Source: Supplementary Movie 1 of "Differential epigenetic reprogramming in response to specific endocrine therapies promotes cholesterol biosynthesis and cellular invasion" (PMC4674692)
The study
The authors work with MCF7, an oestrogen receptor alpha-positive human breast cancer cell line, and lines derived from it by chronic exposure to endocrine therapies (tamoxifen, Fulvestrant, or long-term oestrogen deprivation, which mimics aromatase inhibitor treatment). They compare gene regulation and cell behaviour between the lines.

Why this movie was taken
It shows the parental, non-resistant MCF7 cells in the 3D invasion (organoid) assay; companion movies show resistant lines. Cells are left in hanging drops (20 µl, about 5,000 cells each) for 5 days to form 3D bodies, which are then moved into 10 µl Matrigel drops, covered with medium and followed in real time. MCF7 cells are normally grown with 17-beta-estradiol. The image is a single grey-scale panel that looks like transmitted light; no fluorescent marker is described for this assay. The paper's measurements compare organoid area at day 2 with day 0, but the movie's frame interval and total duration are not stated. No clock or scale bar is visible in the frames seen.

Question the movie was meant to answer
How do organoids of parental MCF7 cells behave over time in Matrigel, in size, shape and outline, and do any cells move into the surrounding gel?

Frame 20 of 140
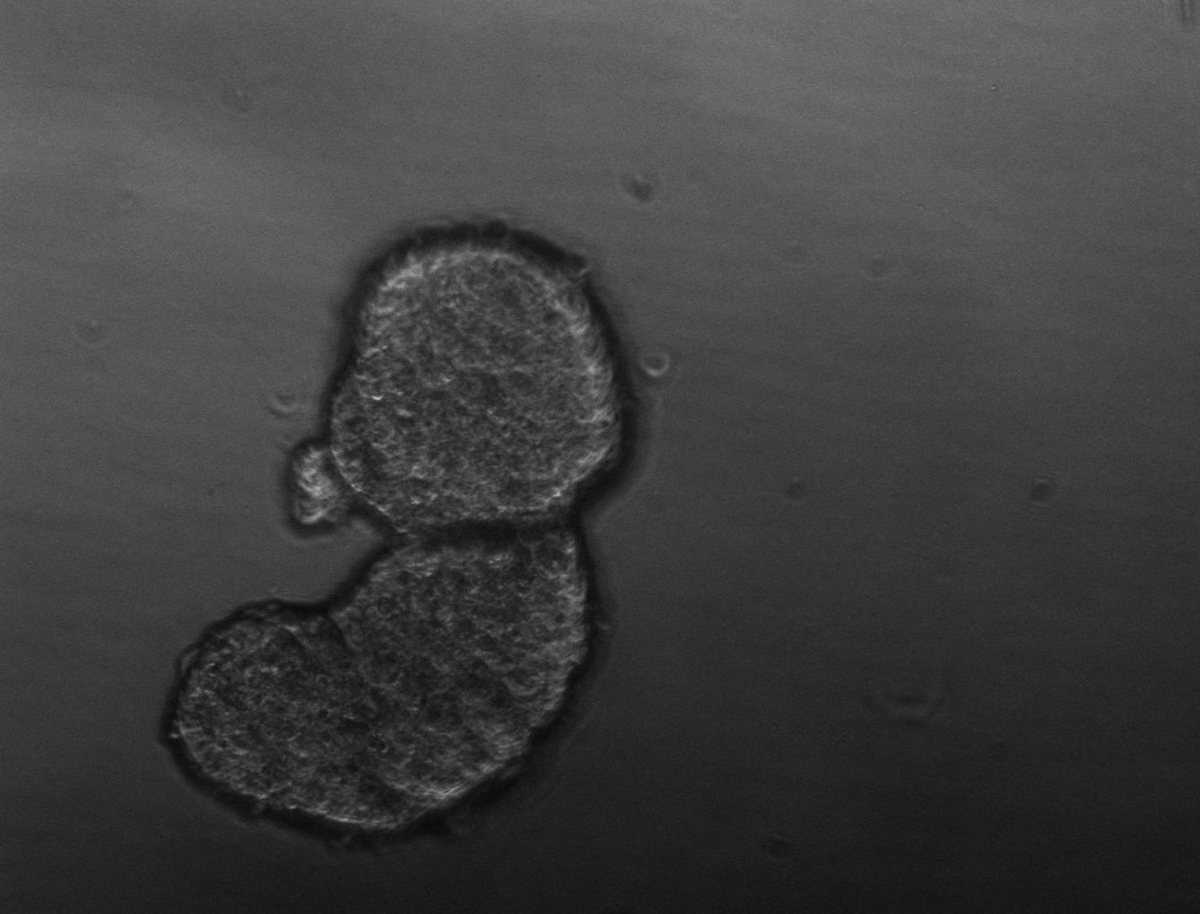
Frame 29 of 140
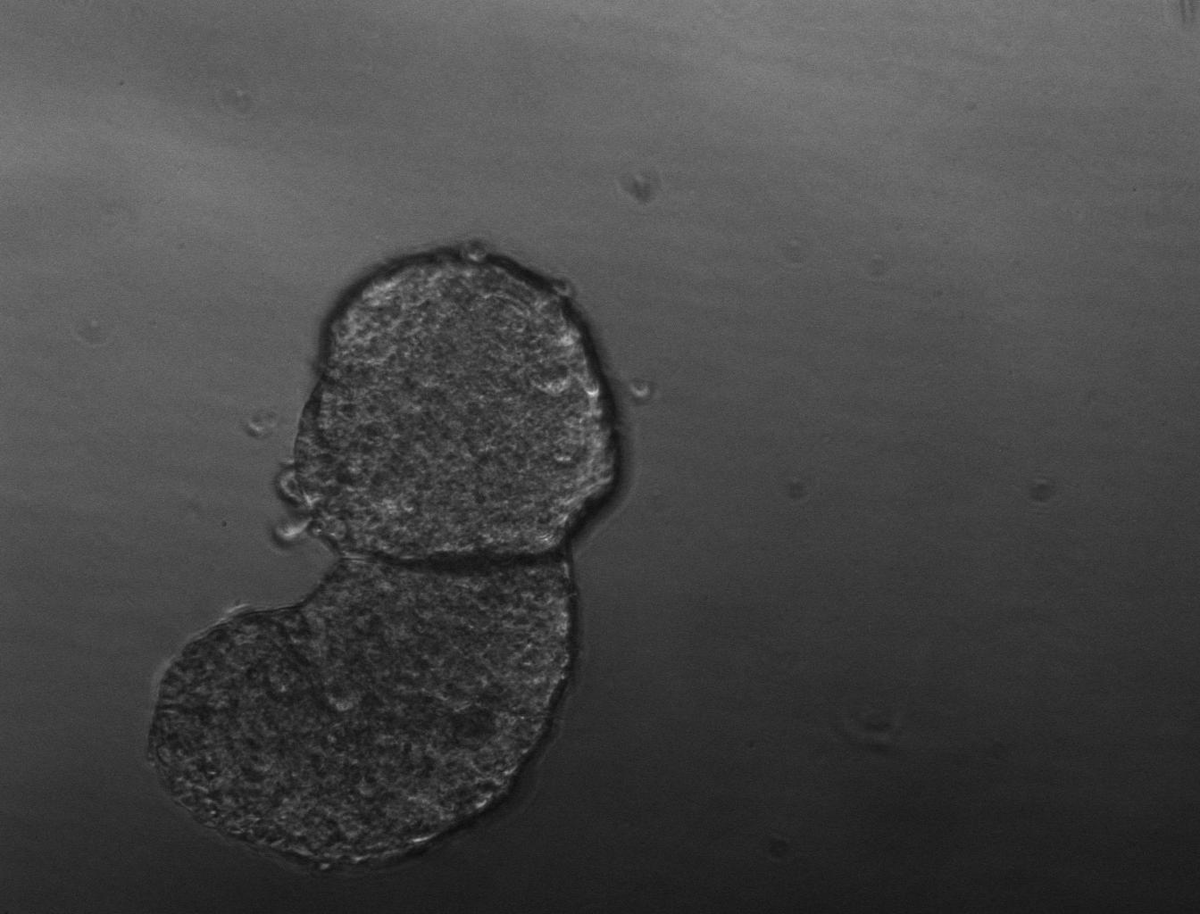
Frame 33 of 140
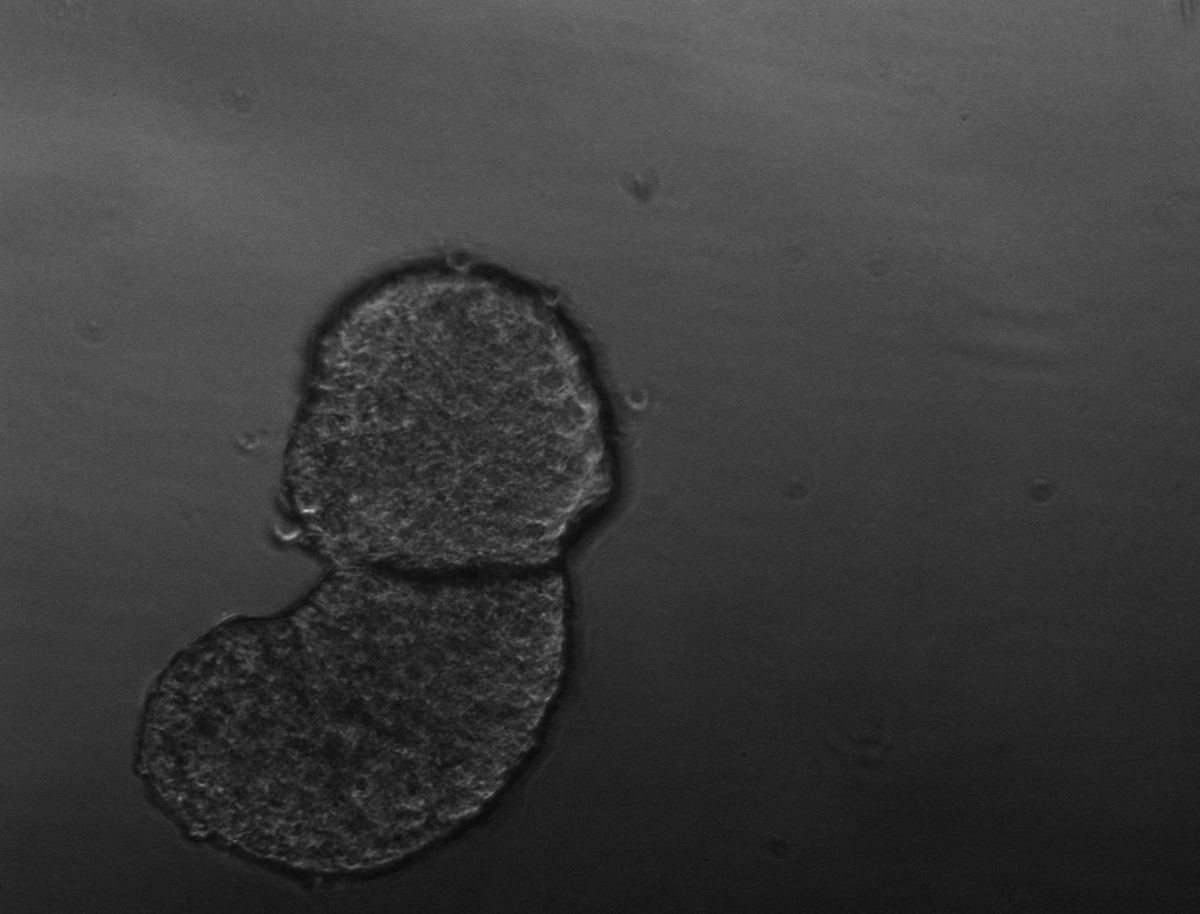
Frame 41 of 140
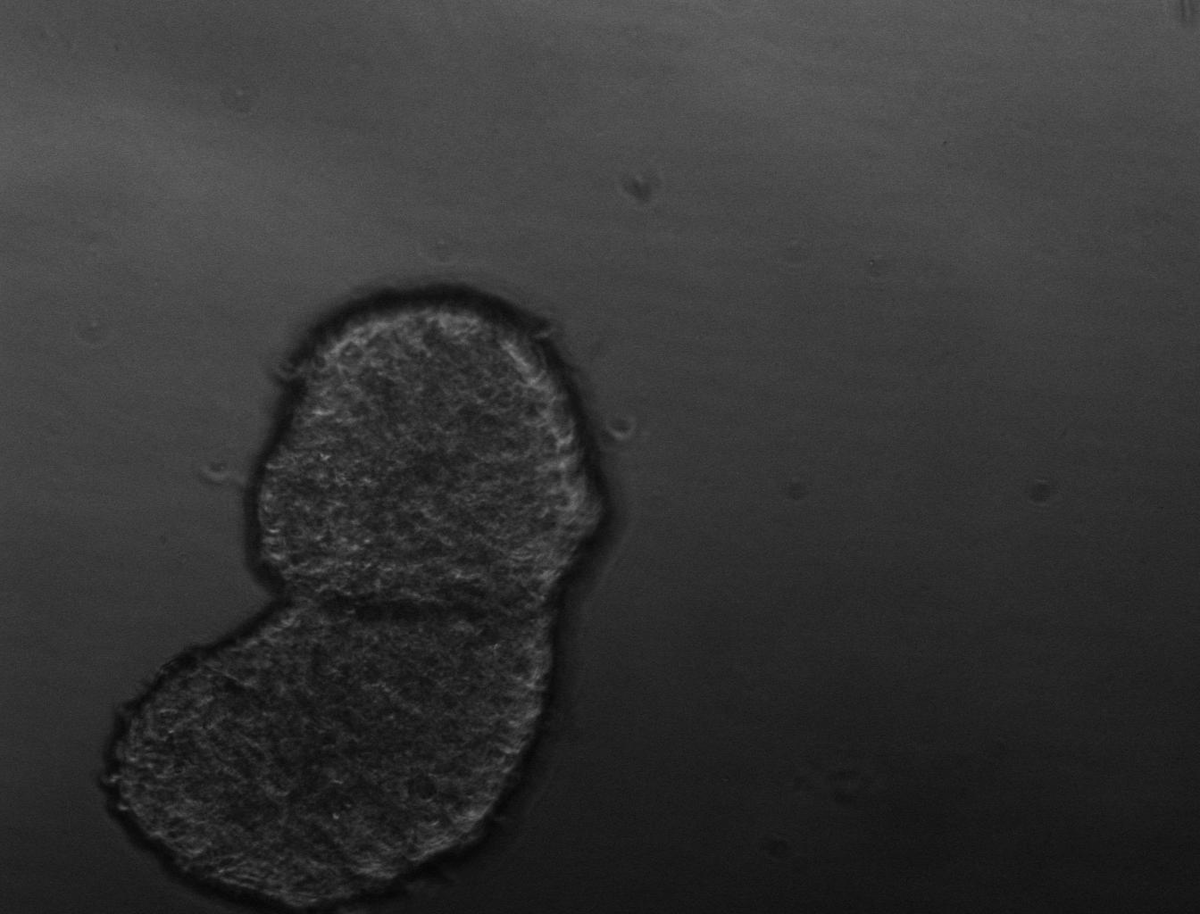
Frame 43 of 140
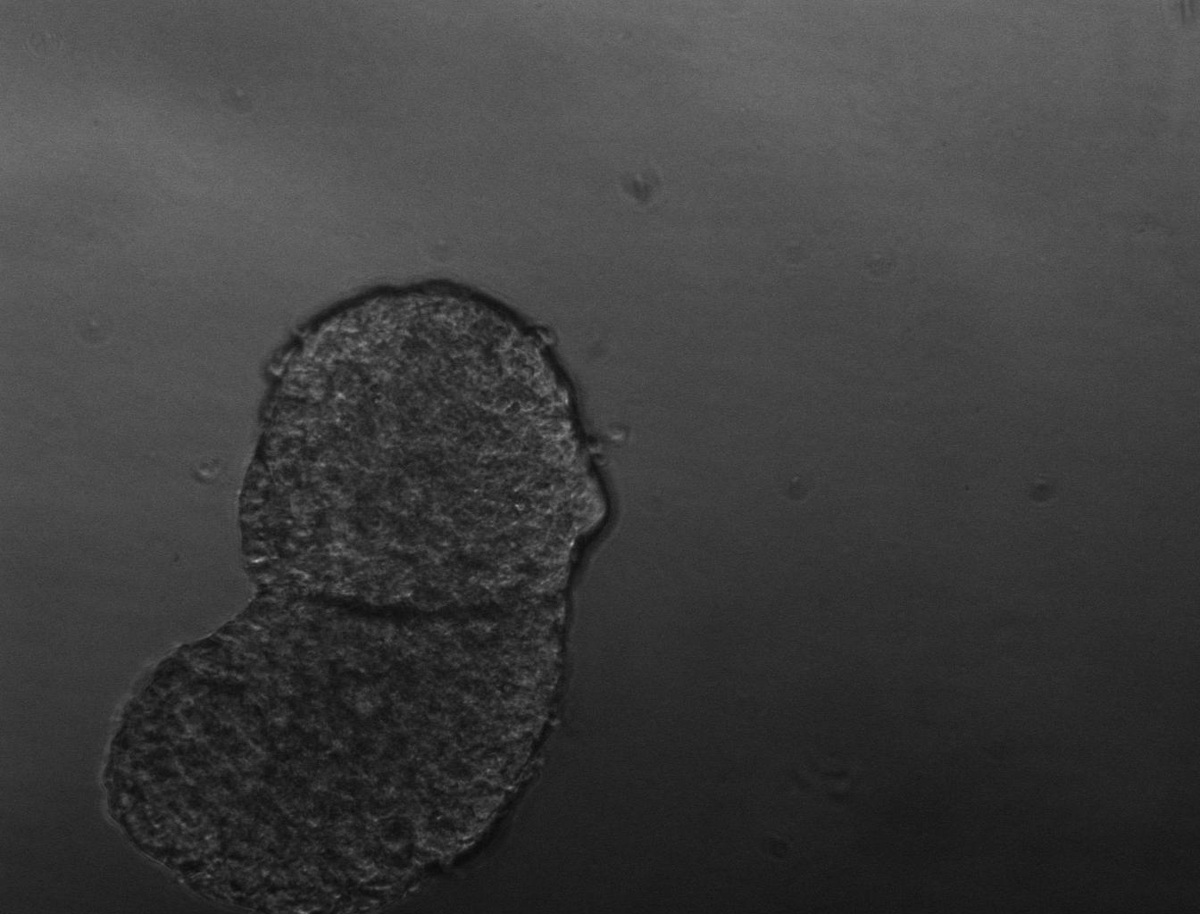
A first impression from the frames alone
One seam outlasts its neighbours: contact widens before the boundary fades. Seen: the lower lobes merge and the side lobe is almost incorporated by about frame 33, while the line between upper and lower bodies stays dark and nearly straight. The neck is already widening at 29-33. The seam loses contrast only from about 35 and is near tissue texture by 51, while the rim changes differently. Established: tissue fusion is often treated as viscous flow driven by surface tension, limited by cell rearrangement. Inference: adhesion across a contact and mixing or removal of the boundary may be separate steps here. A trapped matrix layer, a polarised surface layer on each body, or different contact ages could set the delay. The nearly flat seam suggests neither body strongly indents the other, so similar effective tension or stiffness is possible.

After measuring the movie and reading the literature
Seam between merging tumour balls fades late
In one movie, the dark line between two fusing clumps of breast cancer cells stayed strong while their join began to widen and then faded as the waist filled out; whether that line is a real layer or only the optical shadow of the cleft between two rounded clumps was not tested.

What could not be tested comes first. This is one contact in one movie of parental MCF7 cells, without z-stack, marker or labelled cells, so the nature of the dark seam is unresolved.

Several MCF7 clumps already touch at frame 1 and round up into one smooth body. The first reader noted that the line between upper and lower bodies stayed dark while other contacts merged, fading after the neck had begun to widen. I segmented the bodies and traced the darkest path across the neck, with the same search inside plain tissue as a null. The main claim holds. From frame 24 to 34 the neck grew from 228 to 279 px while seam contrast stayed at 0.46-0.54, against a null near 0.11. It then fell to 0.31 at 42 and 0.21 at 50, reaching null near 60, when the neck was 97% of the upper body's width.

Two corrections follow. Focus jumps four times, so frame 51 is not evidence of loss. At matched focus the loss is nonetheless present: about 0.47 at 24-28, 0.27-0.38 at 43-46, 0.17-0.20 at 53-59. And the neighbours did not all finish by 33: the small lower lobe faded by about 20, but a line at the left-lobe contact lasted to about 38, measured with hand-placed anchors.

The best-supported reading, at about 0.6, is ordinary fusion: a cleft between two rounded bodies bends light like their outer rim and disappears as the waist fills. In its favour, the seam is nearly absent in a sharp early frame, resembles the rim, and fades in 34-50 as the neck ratio rises. Against it, the seam became slightly stronger at two refocusings, and during 24-33 contrast rose with neck ratio (r = +0.63). A steep groove could give a plateau, but that was not modelled. A boundary layer removed as a second step, or a trapped gel film, is not excluded; matrix coats do block coalescence in ovarian spheroids.

Of five other movies opened (MCF7T, MCF7F, LTED, mock LTED, lovastatin LTED), none repeats the seam. Only MCF7F has fusing bodies, and its gap changes at a refocus. The paper uses the movie to show lack of invasion; Figs 1 and 6, the Methods and a keyword search of the supplement give no fusion analysis. The nearest paper opened already tracks contact length in fusing spheroid pairs and reports lasting matrix modules. One Matrigel study reports that MCF-7 aggregates did not coalesce, but these bodies were touching at the start.

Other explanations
1. Two real steps: neck growth, then removal of a boundary layer (matrix coat or polarised surface). About 0.2. FOR: plateau over 24-34 with 22% neck widening; the seam sharpens on refocus, as a real structure would; coats block coalescence in ovarian spheroids (PMC8358442). AGAINST: no marker, n = 1, seam almost absent in focus at frame 2, fade coincides with notch closure.

2. Trapped Matrigel film in the cleft, squeezed out late. About 0.1. Contact existed at frame 1; whether gel entered is unknown. Cannot be separated from rival 1 here.

3. Pure focus artefact with no change at the seam. About 0.05. FOR: repeated refocusing; in MCF7F a dark gap gives way to continuous-looking tissue at the 42/43 refocus. AGAINST: the matched-focus loss, and seam and rim moving in opposite directions over 34-42.

4. Bodies at different depths sliding into one plane. About 0.05. FOR: different focal depth at frame 1. AGAINST: does not explain the smooth neck growth after frame 24.

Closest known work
NEAREST, opened: PMC9461702 (passages), label-free time-lapse of fusing spheroid pairs measuring contact length and intersphere angle, with two matrix modules staying visible in fused pairs from day 7 of maturation. Same: transmitted-light fusion, neck growth, a boundary that can stay distinct. Different: chondrogenic progenitor spheroids in agarose wells, no seam contrast over time. Left as new: only that one MCF7 contact in Matrigel kept its line while the neck widened about 22% and then lost it.

PMC7387529 (passages opened): fusion of mesenchymal and epithelial-like spheroids related to structure and mechanics; different cells, and no seam timing in passages read.
PMC8358442 (passages opened): a basement-membrane-like coat prevents ovarian spheroid coalescence; different cells, coalescence or none, no seam timing.
PMC4366230 (passages opened): 4D Matrigel study stating MCF-7 aggregates did not coalesce. Here bodies already touching do merge; separate versus touching starts probably explain this (inference).
PMC5338862, PMC8596109: abstracts in search results only.

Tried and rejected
- Frame 51 as proof of seam loss: rejected; the refocus removes even the rim (0.05). Frames 53-62 used.
- Pure focus artefact: judged unlikely from matched-rim comparison and opposite trends in 34-42.
- Seam strength simply follows defocus: not upheld; it rose at the 23/24 and 42/43 refocusings.
- Seam strength simply follows neck ratio: not upheld; r = 0.09 (5-23), +0.63 (24-33), -0.96 (34-42), -0.92 (43-50), -0.10 (53-60).
- Lower lobes fully merged before 33: not upheld; left-lobe line to about 38, rough anchors.
- Zipper-like fading: contrast by fifths is noisy; right end weakens from about 38, no clear front.
- Replication, five movies opened: MCF7T (file s3), MCF7F (s4), LTED (s5), mock LTED (s6), lovastatin LTED (s8). Only MCF7F has fusing bodies, confounded by refocus. Not opened: ethanol LTED (s7), terbinafine LTED (s9).

